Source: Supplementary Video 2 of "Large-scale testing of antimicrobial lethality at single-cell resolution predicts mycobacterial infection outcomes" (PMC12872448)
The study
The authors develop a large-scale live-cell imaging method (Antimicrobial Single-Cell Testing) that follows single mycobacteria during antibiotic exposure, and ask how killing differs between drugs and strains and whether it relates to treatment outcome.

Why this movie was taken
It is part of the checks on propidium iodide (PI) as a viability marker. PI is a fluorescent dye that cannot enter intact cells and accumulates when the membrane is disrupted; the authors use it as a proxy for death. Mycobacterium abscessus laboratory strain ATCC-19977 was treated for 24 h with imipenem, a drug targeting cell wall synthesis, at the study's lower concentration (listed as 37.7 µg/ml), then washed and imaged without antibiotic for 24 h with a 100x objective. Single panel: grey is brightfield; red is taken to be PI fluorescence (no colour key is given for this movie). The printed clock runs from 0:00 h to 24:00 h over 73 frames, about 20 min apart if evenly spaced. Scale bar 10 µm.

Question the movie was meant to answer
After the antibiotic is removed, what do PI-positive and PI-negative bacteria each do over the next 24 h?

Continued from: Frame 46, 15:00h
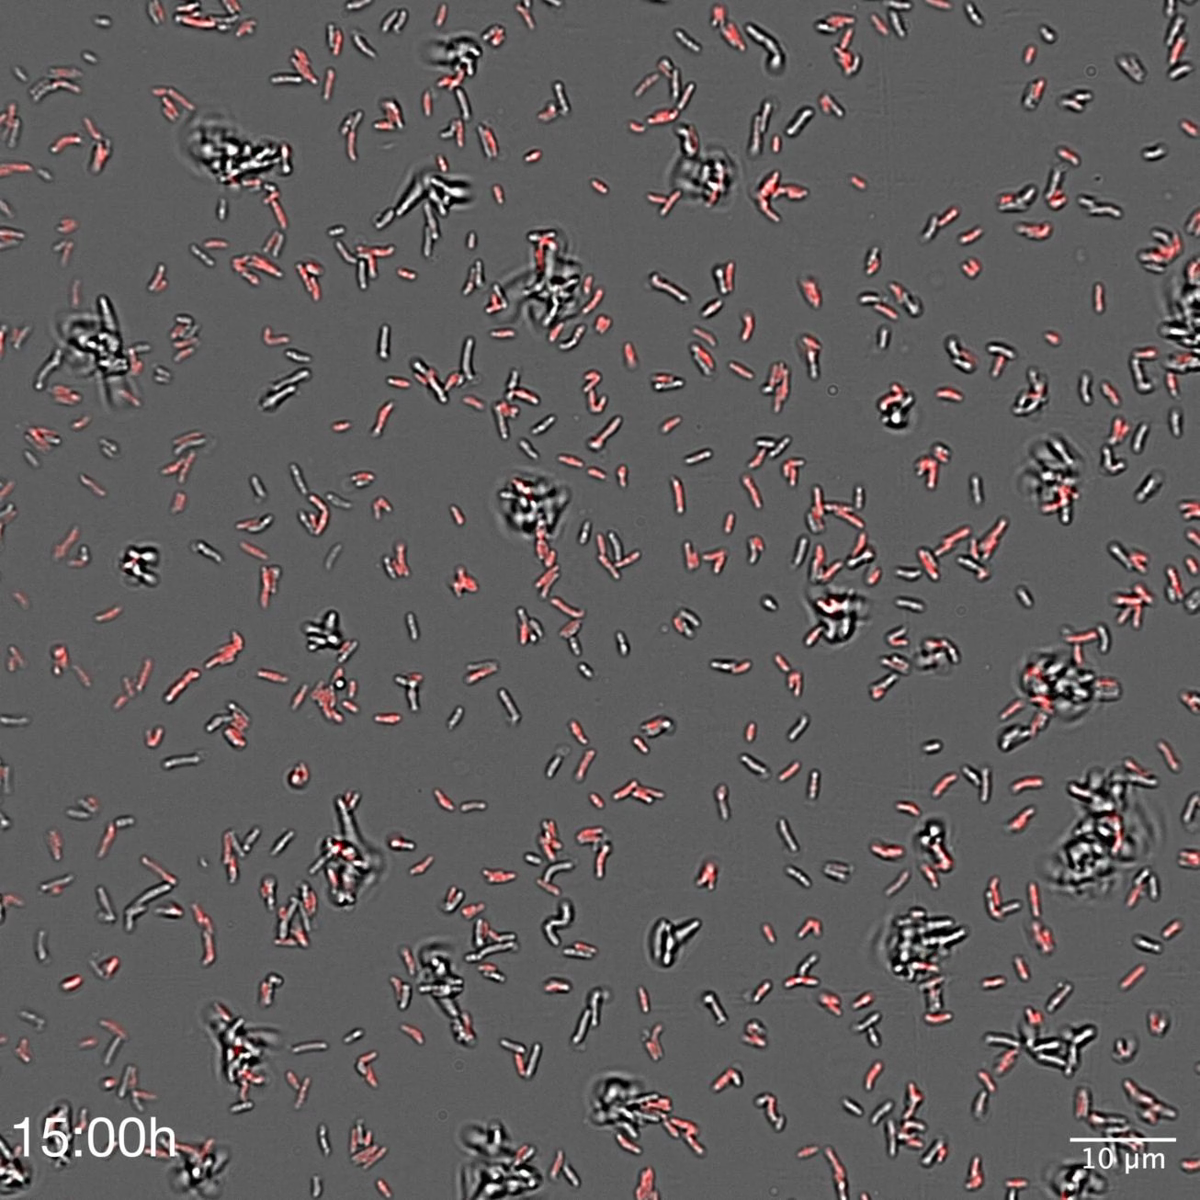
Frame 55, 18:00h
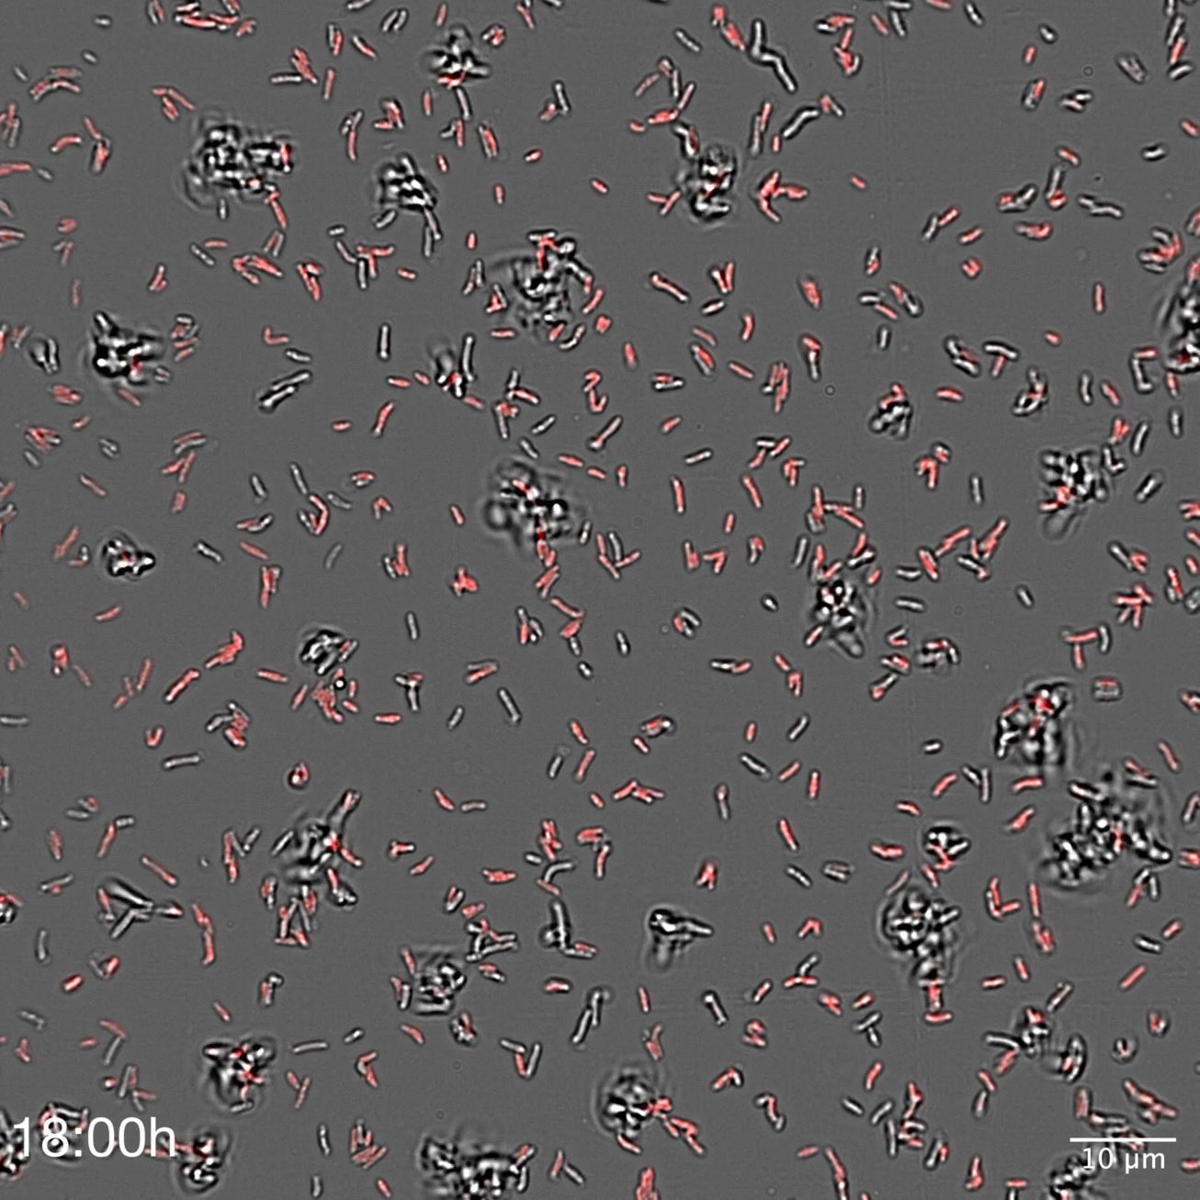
Surviving lineages keep dividing, and a few cells are still only now leaving lag. A long, curved PI-negative rod near the top edge lengthens and, between 17:40 and 18:00 h, becomes a zigzag of straight arms, as expected if septa form and successive joints V-snap. A rod just below it, unchanged until about 14 h, lengthens visibly from about 15-16 h, so some cells needed well over half a day to restart wall growth. The S-shaped chain noted at 15 h becomes a branched group with an upright arm, and a thin-armed group at lower left also lengthens.

Established microcolonies swell and refold: a splayed one in the upper left loses its arms between 15:40 and 16:00 h and is a dense pile by about 16:40 h. One right-hand colony shifts away by 16:00 h and leaves a small stained group behind, unchanged. The dead-looking cells are thus probably passive passengers, which supports the idea that at least some PI signal in piles was carried over.

Membrane failure continues at a steady pace: about half a dozen rods outside the colonies stain between 15:20 and 17:40 h, most without changing shape. Many single PI-negative rods still do nothing, and no isolated PI-positive rod visibly grows.

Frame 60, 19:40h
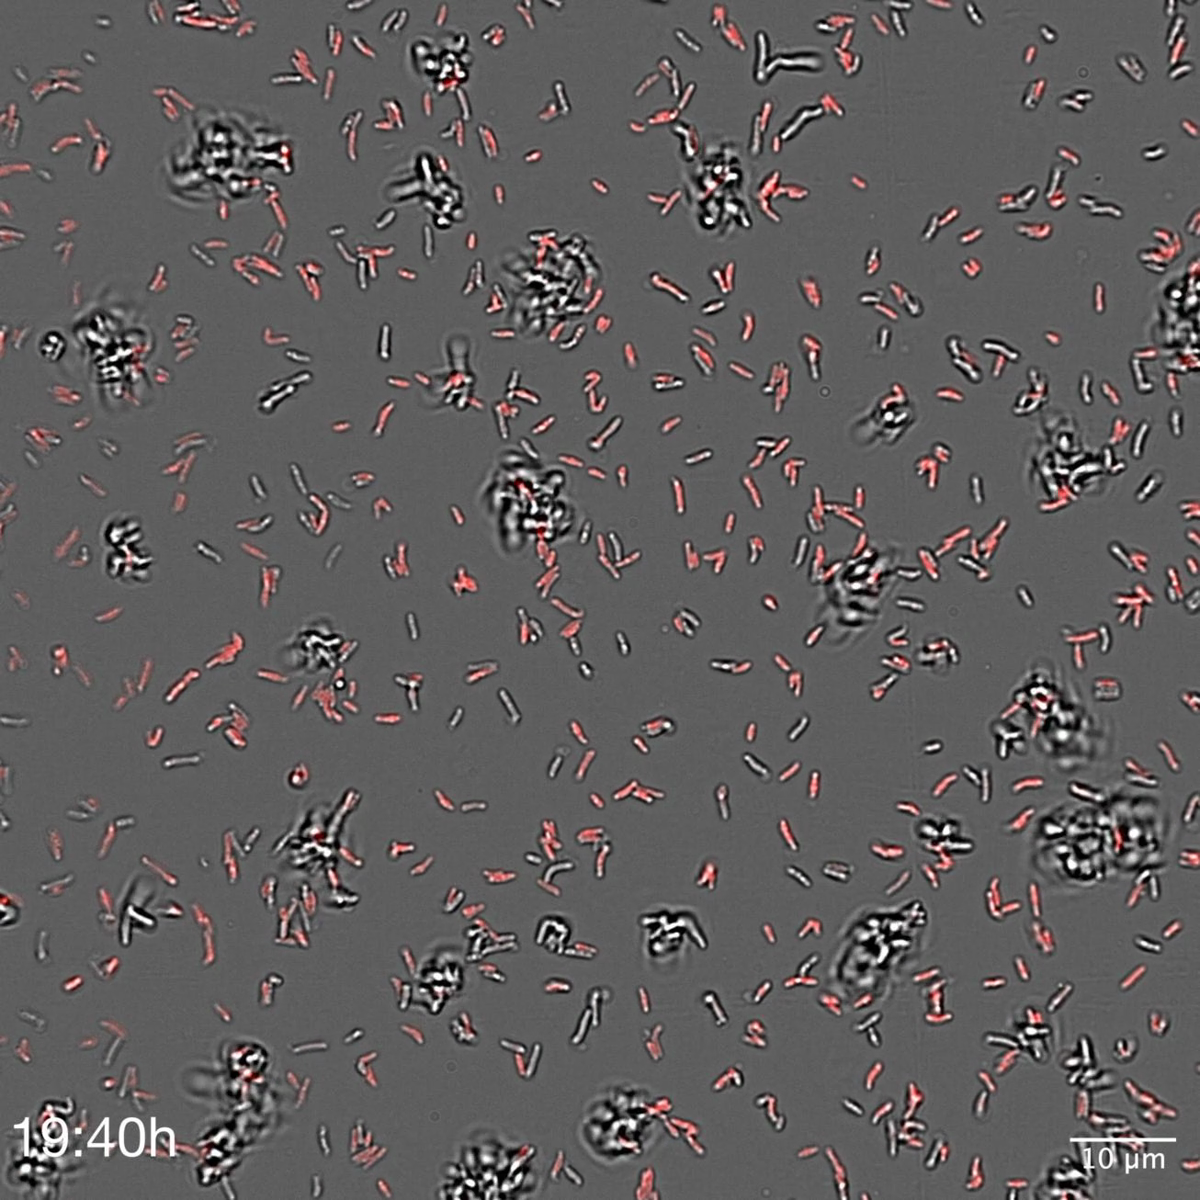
Recovered lineages now grow mostly by repeated division inside microcolonies, and younger ones are catching up. The zigzag chain near the top edge opens into a wide V, its kinked distal arm swinging round and lengthening until its tip lifts out of focus, so both sides of the first joint are still growing. An upright PI-negative group at lower centre buckles into a compact pile between 19:20 and 19:40 h, and the thin-armed group at lower left loses its splayed shape. Larger colonies also spread: the lower-left one extends until it meets its neighbour below, and the large right-hand colony abruptly repacks between 19:00 and 19:20 h, probably releasing strain built up by growth among attached cells.

One colony at lower right tilts away, leaving stained rods at its former edge unchanged, another sign that these are inert bystanders. Membrane failure persists: several isolated PI-negative rods stain, among them a very short one by about 18:40 h, without bursting. Many single PI-negative rods remain static, and no isolated PI-positive rod visibly grows.

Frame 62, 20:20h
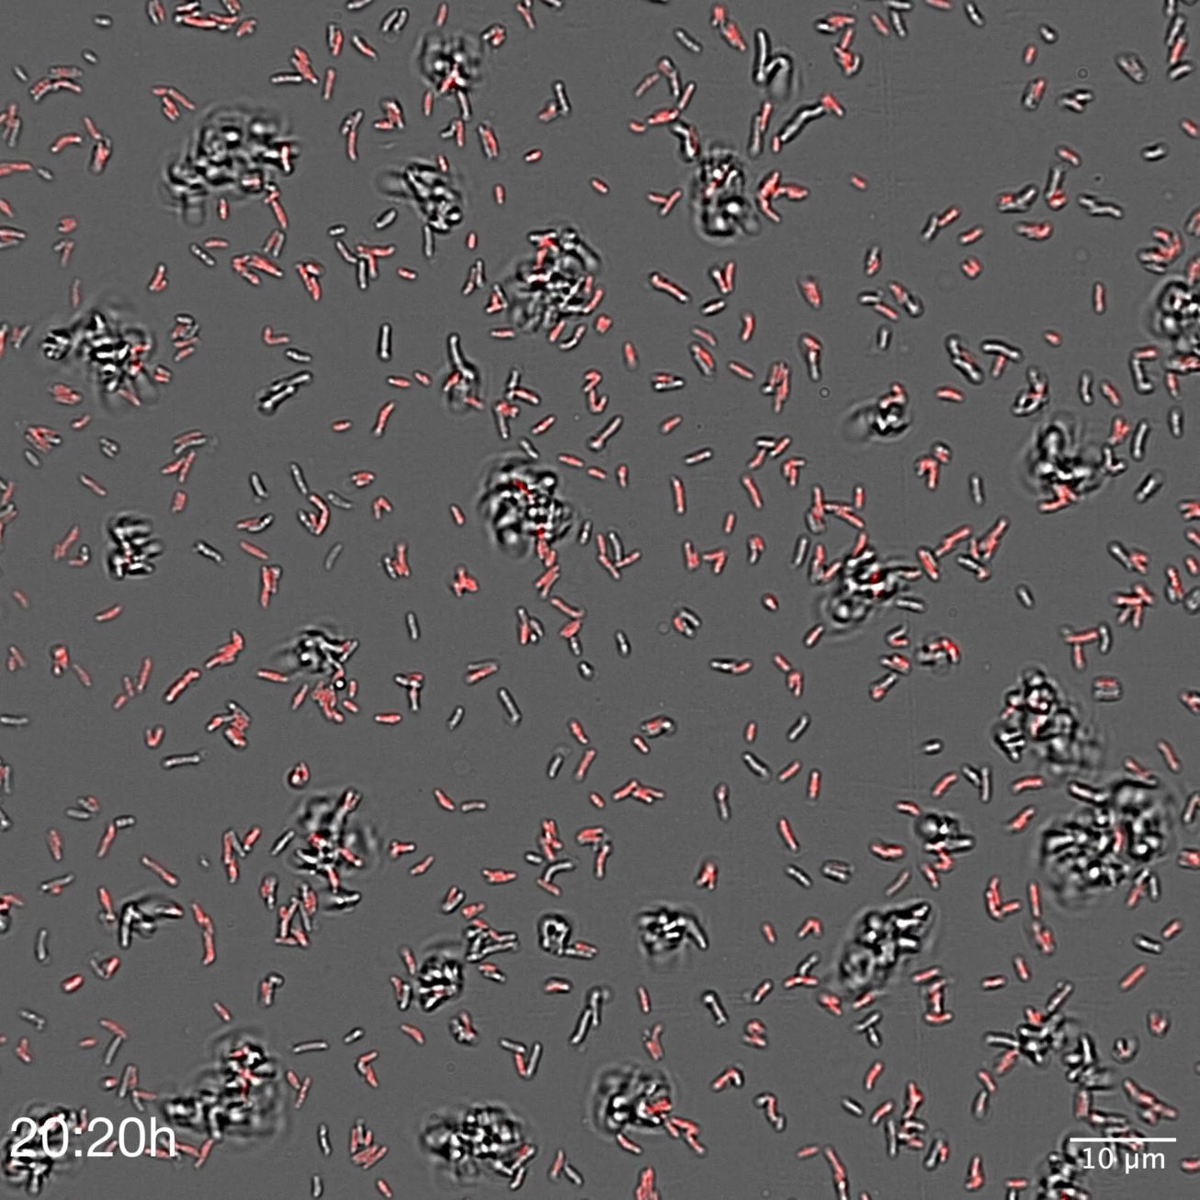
Snapping and repacking continue over these 40 minutes, as growing sisters that stay attached build up strain and release it suddenly. The PI-negative lineage near the top edge still holds its wide V at 20:00 h, then its distal arm folds down into a narrow one by 20:20 h, as expected if another joint gives way after septation. The thin-armed group at lower left also swings its arms together into a bent bundle. These movements are too fast to be elongation alone. The whole field sharpens at 20:00 h, however, so smaller changes in colony outline at that moment may be focus. A small compact cluster at the far left lies close to its larger neighbour but remains distinct from it.

Membrane failure can also strike within a group: in a small compact cluster right of centre, a faint PI signal becomes strong by 20:00 h, roughly tripling in stained area, and stays so at 20:20 h without the cluster moving away or bursting. Older stained cells brighten only slightly with the refocus, so this is mostly real uptake, though a rod turning into view could contribute. Freshly exposed nucleic acid would explain why it outshines older stained cells. I cannot tell whether those cells had regrown first. A brighter PI spot in the colony just above could instead be a buried cell coming into focus.

Most isolated rods, stained or not, remain static.

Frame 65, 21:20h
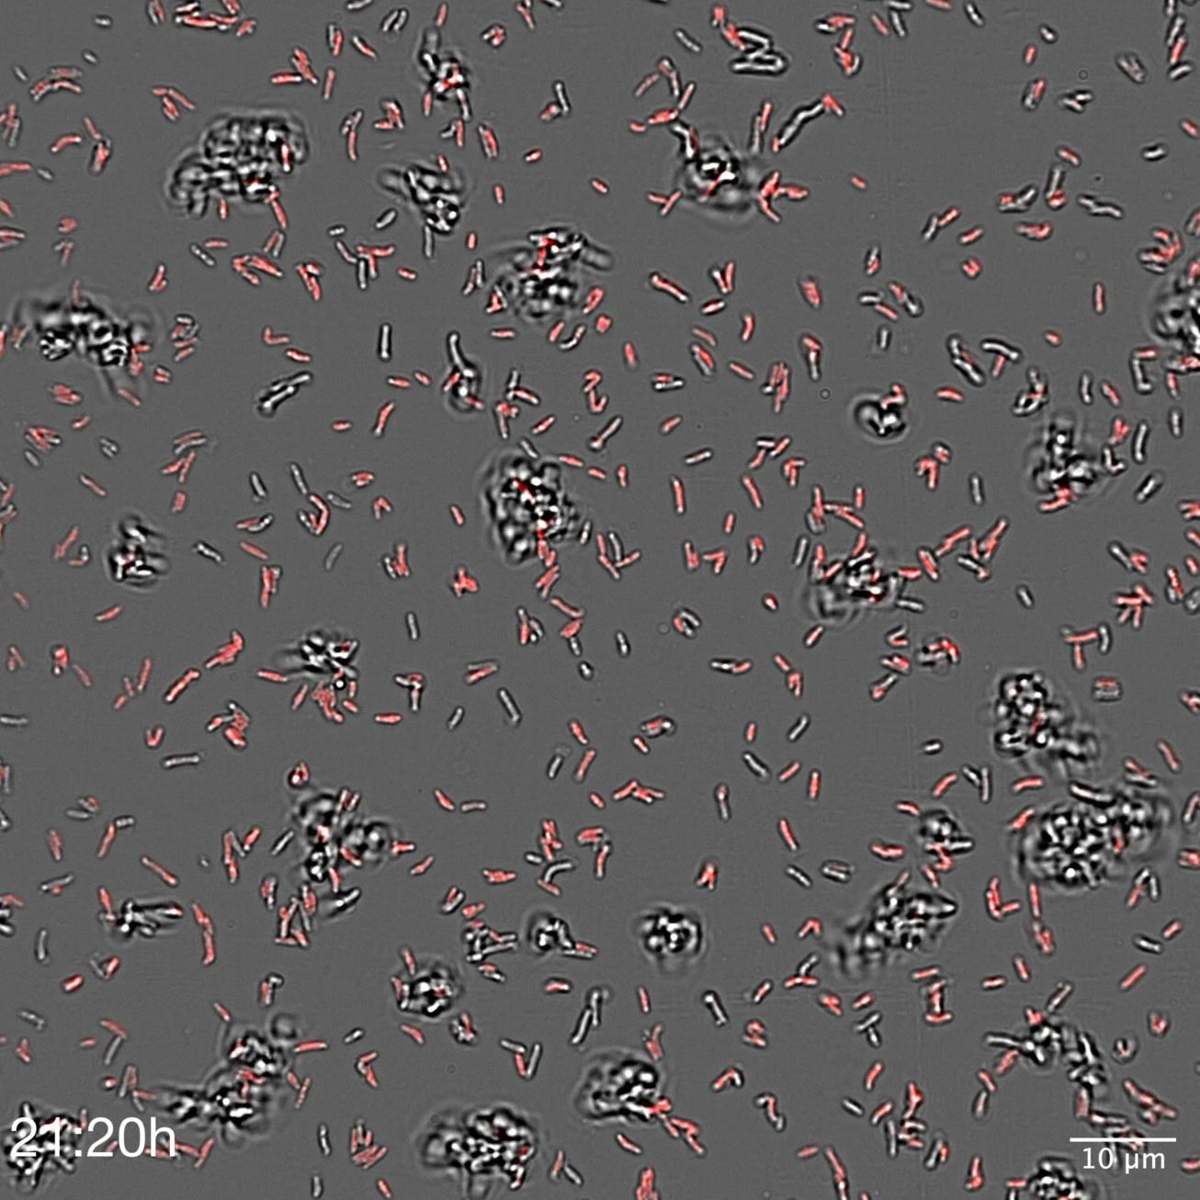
Recovered lineages keep growing as attached sisters, and whole microcolonies now rearrange in steps. The PI-negative lineage near the top edge changes from a narrow V to a Z within 20 min, then packs into nearly parallel rods by 21:20 h, consistent with successive joints folding. A small cluster at lower centre, descended from the isolated rod followed since 9 h, keeps its bent arm through 20:40 h, then balls up by 21:00 h. Meanwhile, the pile left of it loosens and shifts, and the lower-right colony lengthens, so growth probably loads these bundles until contacts slip. Tilting contributes too, so outline alone does not measure growth.

The small cluster that stained strongly by 20:20 h stays bright, intact and in place, as expected for cells that do not recover. The PI spot in the colony above shrinks as that colony repacks, which favours a buried stained cell over a fresh death. Membrane failure continues in single cells: a long, static PI-negative rod at lower left stains at 20:40 h without changing shape, and a few others follow by 21:00 h. Many isolated rods remain static, and no isolated PI-positive rod visibly grows.

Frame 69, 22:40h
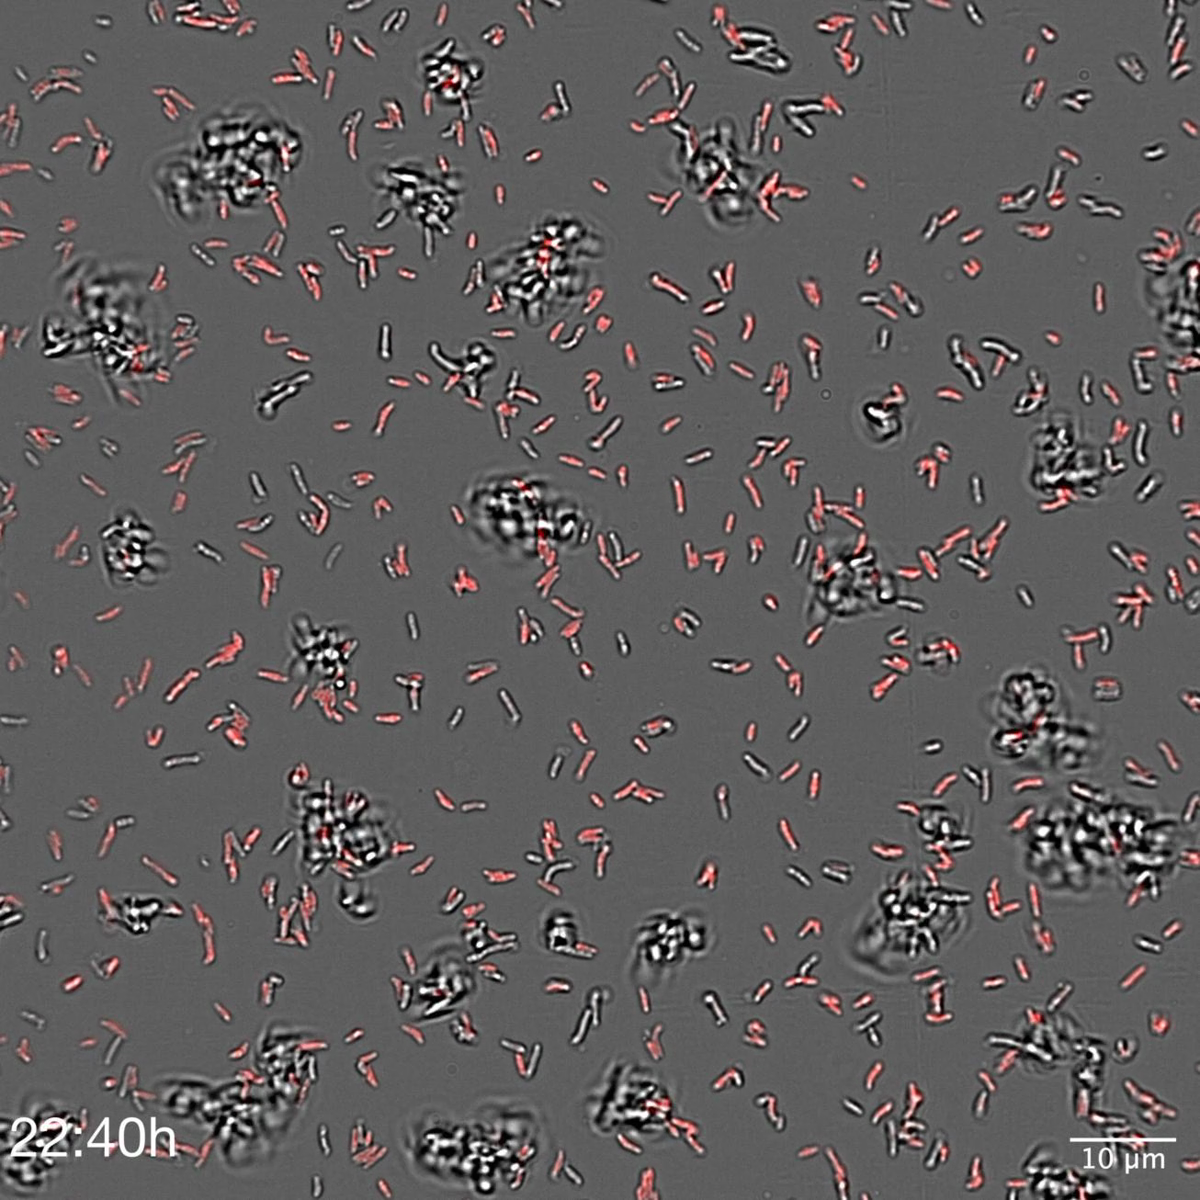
Surviving lineages go on growing, dividing and folding. The clearest case is a long, gently kinked PI-negative chain at upper right of centre: still extended at 21:40 h, it folds into an open V by 22:00 h, and the V narrows by 22:40 h, consistent with V-snapping at a new septum, while the stained rod at its end stays in place, suggesting a neighbour rather than part of the lineage. A small group left of centre keeps its long arm but tilts it over from 22:00 h, while shorter arms spread from its base.

Larger colonies yield at different speeds. The one near the left edge throws up an out-of-focus lobe within 20 min, whereas the central one changes from upright to sideways over about an hour, so growth strain may be released by sudden slip or gradual rolling. The large right-hand colony also broadens.

PI brightens in a colony above it by 21:40 h and, with some fluctuation, stays bright, either a new membrane failure or a buried stained cell exposed by repacking. Two short isolated rods that had excluded PI since washout stain at about 22:40 h without changing shape, so delayed failure is still going on. Other isolated rods scarcely change, and no isolated PI-positive rod visibly grows.

